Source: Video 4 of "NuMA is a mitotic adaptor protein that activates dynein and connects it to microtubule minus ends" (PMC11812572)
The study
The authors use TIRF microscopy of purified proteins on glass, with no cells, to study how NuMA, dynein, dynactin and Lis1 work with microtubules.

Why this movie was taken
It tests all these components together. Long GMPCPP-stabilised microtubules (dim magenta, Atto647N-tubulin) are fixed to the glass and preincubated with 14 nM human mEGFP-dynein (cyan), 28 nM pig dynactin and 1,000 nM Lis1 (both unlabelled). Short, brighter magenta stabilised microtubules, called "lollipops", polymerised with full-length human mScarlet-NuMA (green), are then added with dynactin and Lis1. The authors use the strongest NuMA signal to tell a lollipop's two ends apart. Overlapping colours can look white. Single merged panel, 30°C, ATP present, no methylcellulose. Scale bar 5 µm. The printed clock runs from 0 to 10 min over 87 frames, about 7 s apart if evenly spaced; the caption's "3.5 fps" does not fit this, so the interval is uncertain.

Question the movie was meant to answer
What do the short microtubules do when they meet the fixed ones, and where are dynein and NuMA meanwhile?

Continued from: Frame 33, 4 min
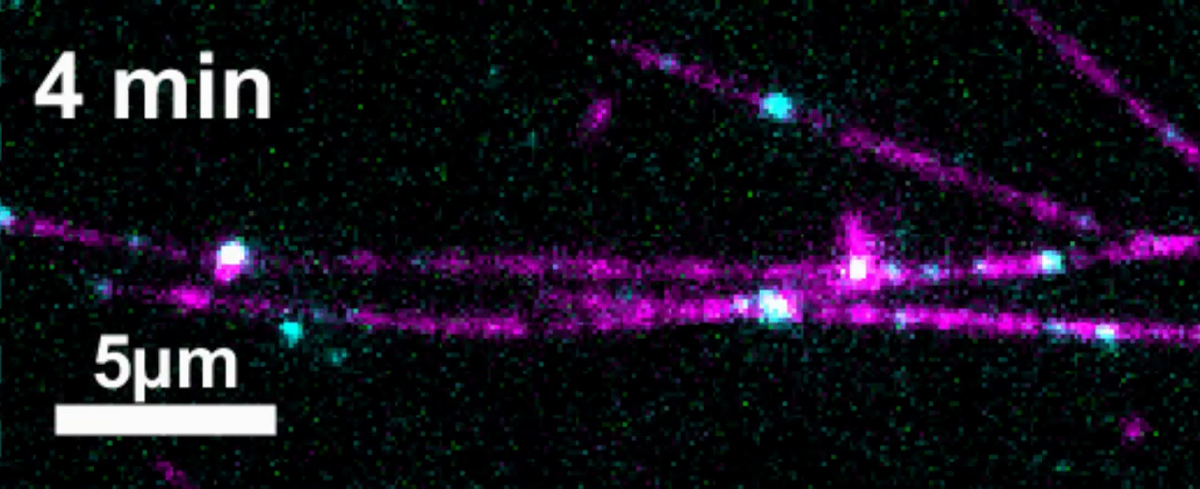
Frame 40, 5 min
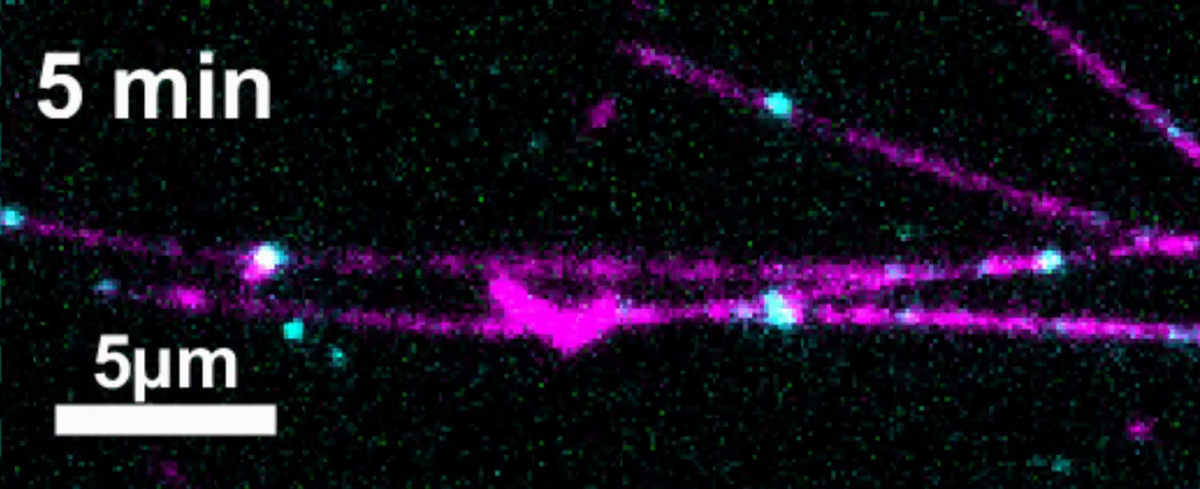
Dynein loses its grip on the first lollipop, while the second continues its slow run. The first NuMA-bearing cap nearly stalls, gaining only about 0.1 µm over some 20 s, just short of a resident dynein spot on the track. Its combined dynein and NuMA signal is about a quarter weaker there than during the run, although dynein stuck to the glass has not dimmed. The whole complex, shaft included, then disappears between two frames and probably left the track. The track continues beyond, so the run did not stop at a visible end. Losing motors one after another would explain weakening, stall and release; a roadblock, or the end tilting off the glass, is possible.

The second microtubule's cap, keeping dynein and NuMA, advances about 0.8 µm the same way, roughly 15 nm/s if frames are evenly spaced. Its shaft trails behind. The faint dynein spot following it runs up from behind at about 70-110 nm/s and can no longer be told apart from the cap, so it probably caught up and joined, or queued there.

A large bright tubulin assembly then appears between the tracks, touching a small dynein spot that had brightened there. It may be a microtubule cluster arriving from solution; capture and any NuMA on it are unproven.

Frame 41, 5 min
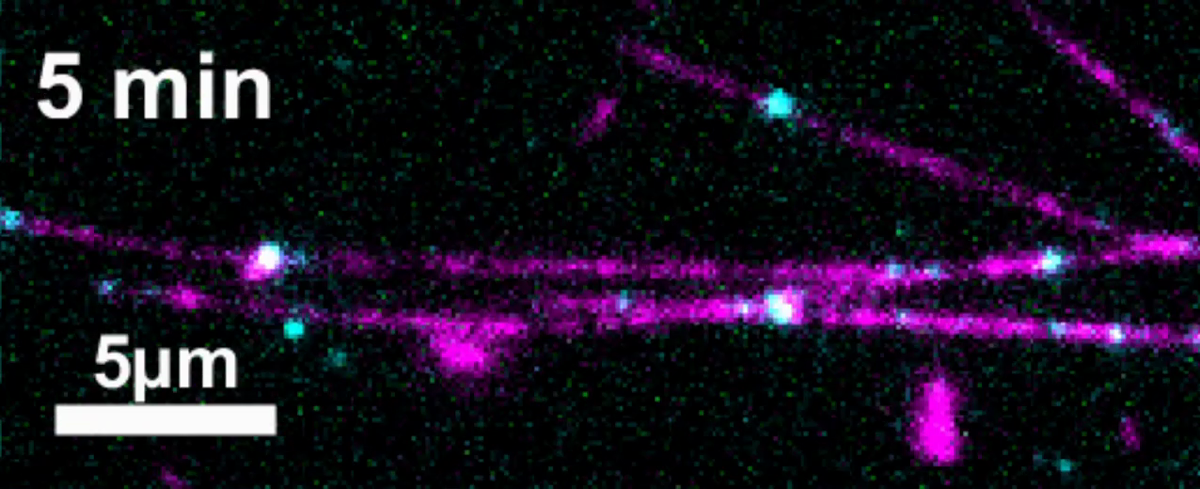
The large tubulin assembly is not held by the dynein it touched, so its arrival was probably a loose, diffusive encounter rather than motor-driven capture. Its broad, angled mass has left the space between the tracks. A smaller, blurred patch now lies a few micrometres back along the lower track, and a separate bright tubulin body has appeared well off that track, beyond the large dynein cluster. The assembly may have broken apart or tumbled, or these may be different microtubules arriving from solution; one interval cannot decide. Neither body shows a clear dynein-NuMA cap, and the small dynein spot stays near its earlier place, so it was not carried off as a motor at the assembly's end.

The second lollipop keeps dynein and NuMA at its cap but gains less than about 0.1 µm, so its slow run has paused or nearly so. A faint dynein spot now stands about 0.7 µm ahead of the cap on the same track, apparently emerging from it. It may be a motor the cap has released, or the earlier follower passing through.

On the lower track, a pale dynein spot brightens beyond the large cluster. One previously lay about 1.3 µm farther out, so it may have moved in, opposite to the lollipops' direction, though fresh binding is possible.

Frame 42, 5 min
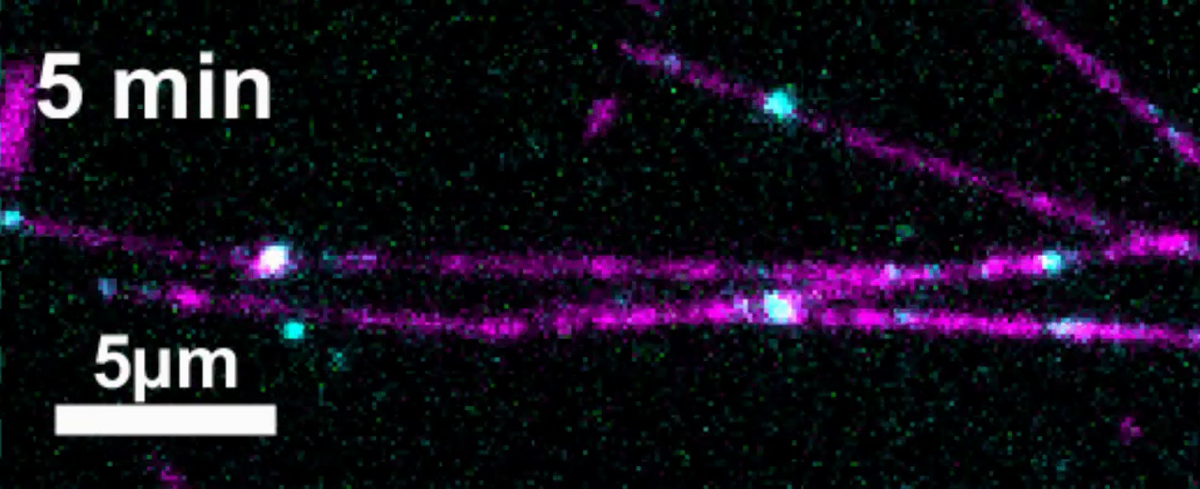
The free tubulin bodies are not captured, which fits passing diffusion: both the blurred patch along the lower track and the separate body off it have gone, leaving the tracks and their main dynein clusters in place. Another elongated tubulin body appears at the far edge of the field, off the tracks. It may be a new arrival or one of the same microtubules, and no dynein-NuMA cap is visible on it.

The second lollipop keeps dynein and NuMA at its cap, which edges forward only about 0.1 µm as the shaft swings behind, so it is still nearly paused. The faint dynein spot that emerged in front of it moves on by about 0.6 µm, near 90 nm/s, so a small dynein assembly can leave while the lollipop lags.

On the lower track, the pale dynein spot that had brightened beyond the large cluster has left its place, while its neighbour is now a longer patch. The spot has probably moved roughly 1.2 µm toward that neighbour, a second shift in a row opposite to the lollipops' direction on the other track. Opposite track polarity would explain this, although diffusion or unbinding and fresh binding remain possible.

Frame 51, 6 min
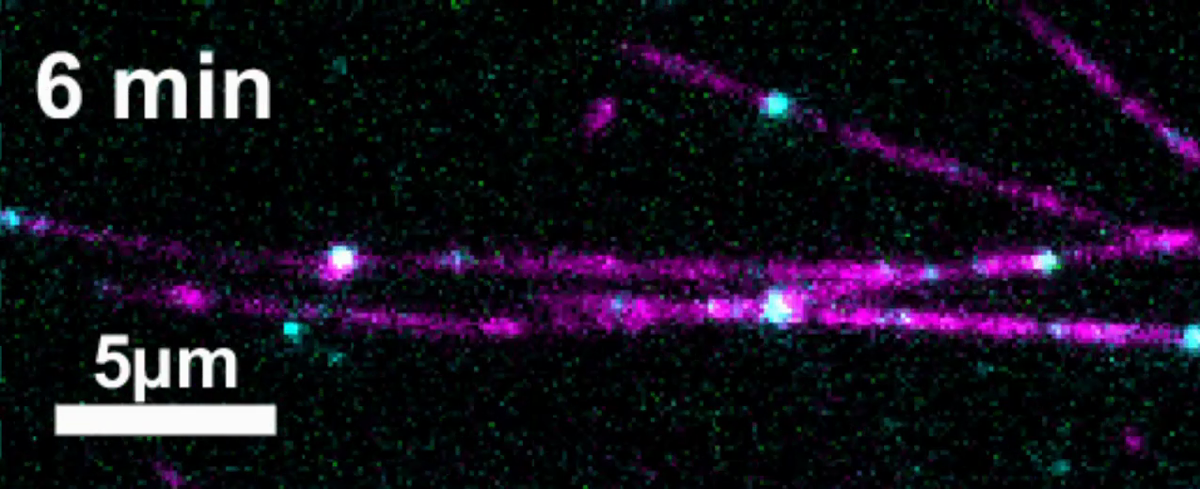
Dynein restarts the second lollipop, so its pause was not permanent. The NuMA-bearing cap moves about 1.5 µm in the same direction: slowly at first, then at roughly 45 nm/s if frames are evenly spaced, before stalling again. Dynein and NuMA stay in the cap throughout. The shaft swings from behind to ahead before the faster phase, remains ahead into the stall, then swings back without restarting movement, so shaft orientation alone does not set the pace.

Ahead on the same track, the faint dynein spot that came out of the cap travels about 3 µm the same way, averaging near 50 nm/s, and continues while the lollipop stalls. This fits dynein walking toward a shared minus end, though dim NuMA or unlabelled cargo could be present.

On the lower track, dynein moves the other way. A spot splits from the large cluster and steps about 0.9 µm and then 2 µm, opposite to the lollipops, before becoming hard to follow. The two tracks probably lie antiparallel, with dynein walking minus-end-ward on each. A bright dynein spot also appears where this track leaves the field; it probably bound there or walked in from outside. The tubulin body at the field's edge has gone, probably by diffusion.

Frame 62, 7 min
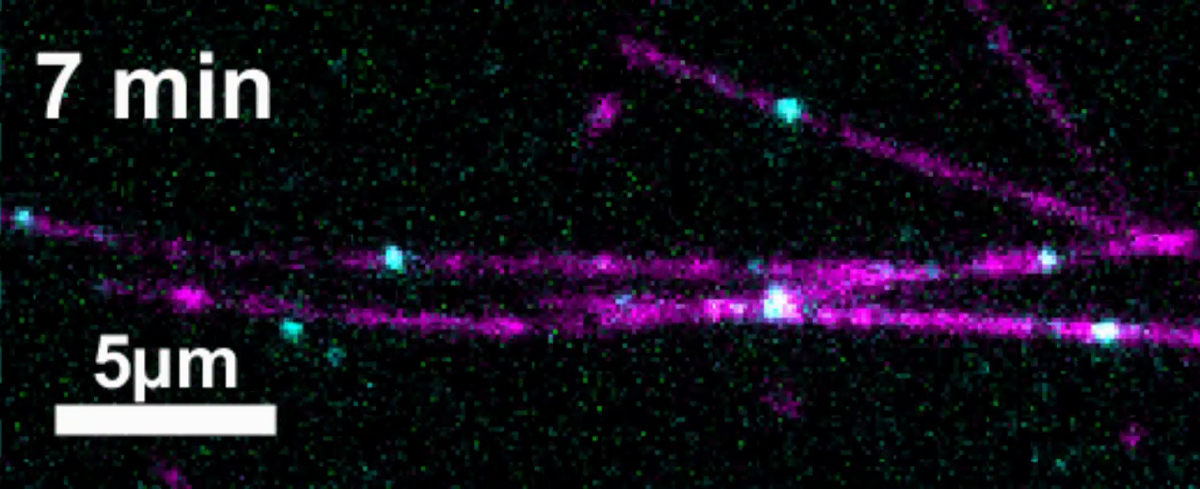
Dynein and the second lollipop part company, but the dynein keeps moving. The NuMA-bearing cap resumes, gaining about 0.4 µm as the shaft swings ahead and then behind; then the bright shaft disappears, leaving a dynein spot on the track. That spot advances about 0.7 µm more the same way, still near 15-20 nm/s if frames are evenly spaced, so hauling the short microtubule probably did not limit its speed. The link between microtubule and motor cluster probably broke while dynein kept its grip. Whether NuMA stayed is unclear, since strong dynein signal can mask it. A tubulin body beside the track could be the released shaft, but a similar free body was already nearby beforehand.

Ahead, the faint dynein spot continues for about 7 µm, near 90 nm/s, several times faster on the same track. On the lower track, the bright dynein spot near the field's edge runs about 1.8 µm the opposite way in two steps, roughly 130 nm/s, and is caught midway, so movement is likelier than replacement. This again suggests that the two tracks have opposite polarity. The far track swings to the crossing, either passively or pulled by motors.

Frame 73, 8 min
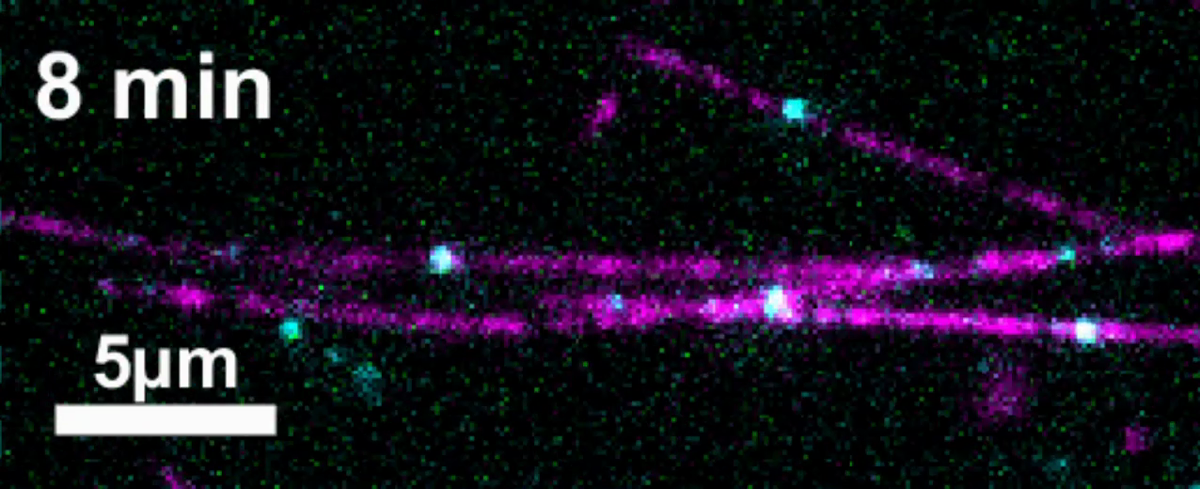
Dynein keeps walking without its lollipop. The spot left on the track when the second microtubule disappeared pauses for about 15 s, then advances steadily, gaining about 1.1 µm in the lollipops' direction without reversing. That is still near 15 nm/s if frames are evenly spaced, so its slow pace probably belongs to the motor assembly rather than to cargo drag. Its core whitens, but track tubulin or NuMA could explain that. The faint, faster dynein spot ahead goes about 2.7 µm farther before becoming lost among resident spots.

Farther along, another dynein cluster creeps about 0.4 µm the same way, off a brightly labelled stretch of tubulin, then dims. Fainter spots now lie nearby, so the cluster may have partly dispersed, though unbinding or bleaching would also dim it. A slowly creeping spot near the track's other end vanishes. The oblique track's cluster shifts about 0.3 µm toward the crossing and then holds. The lower track's bright spot gains about 0.5 µm the opposite way, consistent with that track having opposite polarity.

The far track swings away from the crossing, back, then out of view, which favours passive pivoting over motor pulling.

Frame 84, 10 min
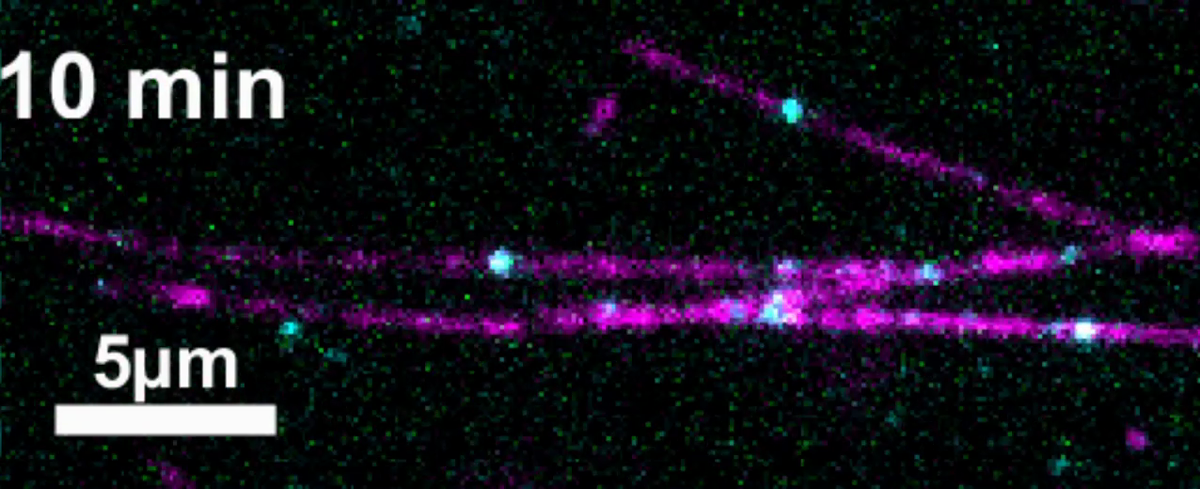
Dynein keeps walking toward what is probably the track's minus end, still without the lollipop it parted from. The spot gains about 1.4 µm more in the same direction, advancing in every step with no clear stall or reversal, so diffusion is an unlikely explanation. The pace is again about 15-20 nm/s if frames are evenly spaced. With no lollipop visible, something within the motor assembly probably sets this pace, such as inactive dynein dragged along or retained NuMA gripping the track. Retained NuMA remains unproven.

Ahead on the same track, a faint dynein spot appears opposite the large cluster on the lower track and persists. It may have bound from solution or crossed from that cluster, which now looks less compact. The bright clusters on the oblique track and farther along the lower track hardly move, so much of the bound dynein remains inactive or stuck. Tubulin hazes come and go near the tracks, probably short microtubules diffusing past; none is captured or hauled.

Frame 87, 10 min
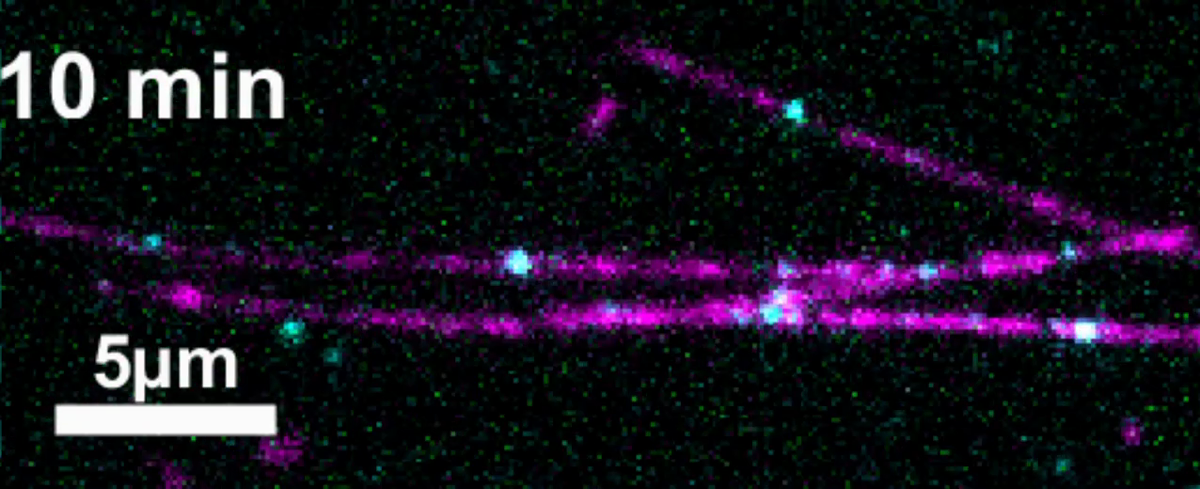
Dynein ends the movie still walking without its lollipop. The bright spot gains about 0.4 µm more in the lollipops' direction, forward in every step and still near 15-20 nm/s if frames are evenly spaced. Well behind it on the same track, a fainter dynein spot barely shifts, then appears about 0.7 µm farther along the same way, near 100 nm/s. If it is one complex, differently loaded assemblies probably walk at different speeds on one track, though fresh binding is possible.

Two tubulin bodies briefly meet the tracks, one on the walking spot's track and one beside the large dynein cluster, then both vanish. Neither visibly carries a dynein-NuMA cap, so bound dynein again fails to hold them.

Overall, the two clear lollipop runs were driven from ends carrying dynein and NuMA together, in one direction along one track. Dynein spots without a lollipop moved that same way on this track and the opposite way on its neighbour, as expected if track polarity sets direction. This fits NuMA linking active dynein to a microtubule end, but the movie has no NuMA-free control and does not show where the motors were activated.

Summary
NuMA probably acts as the adaptor that couples active dynein to one end of a short microtubule, so dynein walking toward a fixed microtubule's minus end hauls that end along. At 0 min one lollipop already touches a track by an end rich in NuMA and dynein. It creeps, speeds up from about 1 min, and covers roughly 16 µm in one direction by 4 min, often at 100-200 nm/s and once near 300 nm/s if frames are evenly spaced, with a stall of about a minute. Its shaft swings freely. The cap's dynein-NuMA signal then weakens, the lollipop stalls, and the whole complex disappears at about 4 min.

A second lollipop, in place by about 1 min, sits still until dynein arrives along the track near 2 min. It starts a slow run only after 3 min, at about 15-45 nm/s with pauses, and covers almost 4 µm. Its shaft disappears between 6 and 7 min, while a dynein spot walks about 3.5 µm farther by 10 min. Many dynein clusters barely move, and passing microtubules without a visible cap are not captured.

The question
The movie answers this partly. Lollipops attach to fixed microtubules by one end and are carried one way along them. Dynein and NuMA appear to sit together at that end: compare 0, 2 and 4 min for the first lollipop, and 4 and 5 min for the second. The capped end bears the pull but need not lead, since at 2 min the shaft lies ahead of it. Dynein also remains scattered along the tracks, and small dynein spots walk without a lollipop, all one way on the lollipops' track and the opposite way on its neighbour. Those two tracks are therefore probably antiparallel.

NuMA is hard to separate from dynein and tubulin where they overlap. Track polarity is unmarked, and there is no NuMA-free control, so minus-end direction and NuMA's necessity are inferred. In another purified system, dynein with dynactin and Lis1 made no processive runs until NuMA's N-terminal part was added, although full-length NuMA was partly autoinhibited there (PMC11623564).

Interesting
1. Dynein keeps its slow pace, about 15-20 nm/s, after the second lollipop is lost, while a fainter spot on the same track runs near 90 nm/s. Something within the brighter assembly, such as inactive dynein or retained NuMA, may limit speed rather than cargo drag. I am fairly sure of the motion but unsure of the cause. Separate NuMA and dynein channels, with spot intensity measured against speed, would test this.

2. The second lollipop carries dynein for about a minute before its slow run. Recruitment and productive pulling may be separate steps, with Lis1, dynactin or motor number limiting the second. The dynein that joins it had apparently moved along the track first, so some motors may already be active on arrival. Confidence is moderate, since pivoting could hide slow movement. Labelled dynactin and Lis1, and a Lis1 titration, would help.

3. Dynein at a NuMA end may exchange. Near 4 min a faint walking spot catches up with the second lollipop, and near 5 min a similar spot emerges in front and walks over 10 µm ahead. It could be the same complex passing through, or a motor released from the cap. Confidence in the traffic is moderate and in its identity low. Two colours of dynein, one on the lollipop and one on the track, would distinguish these.

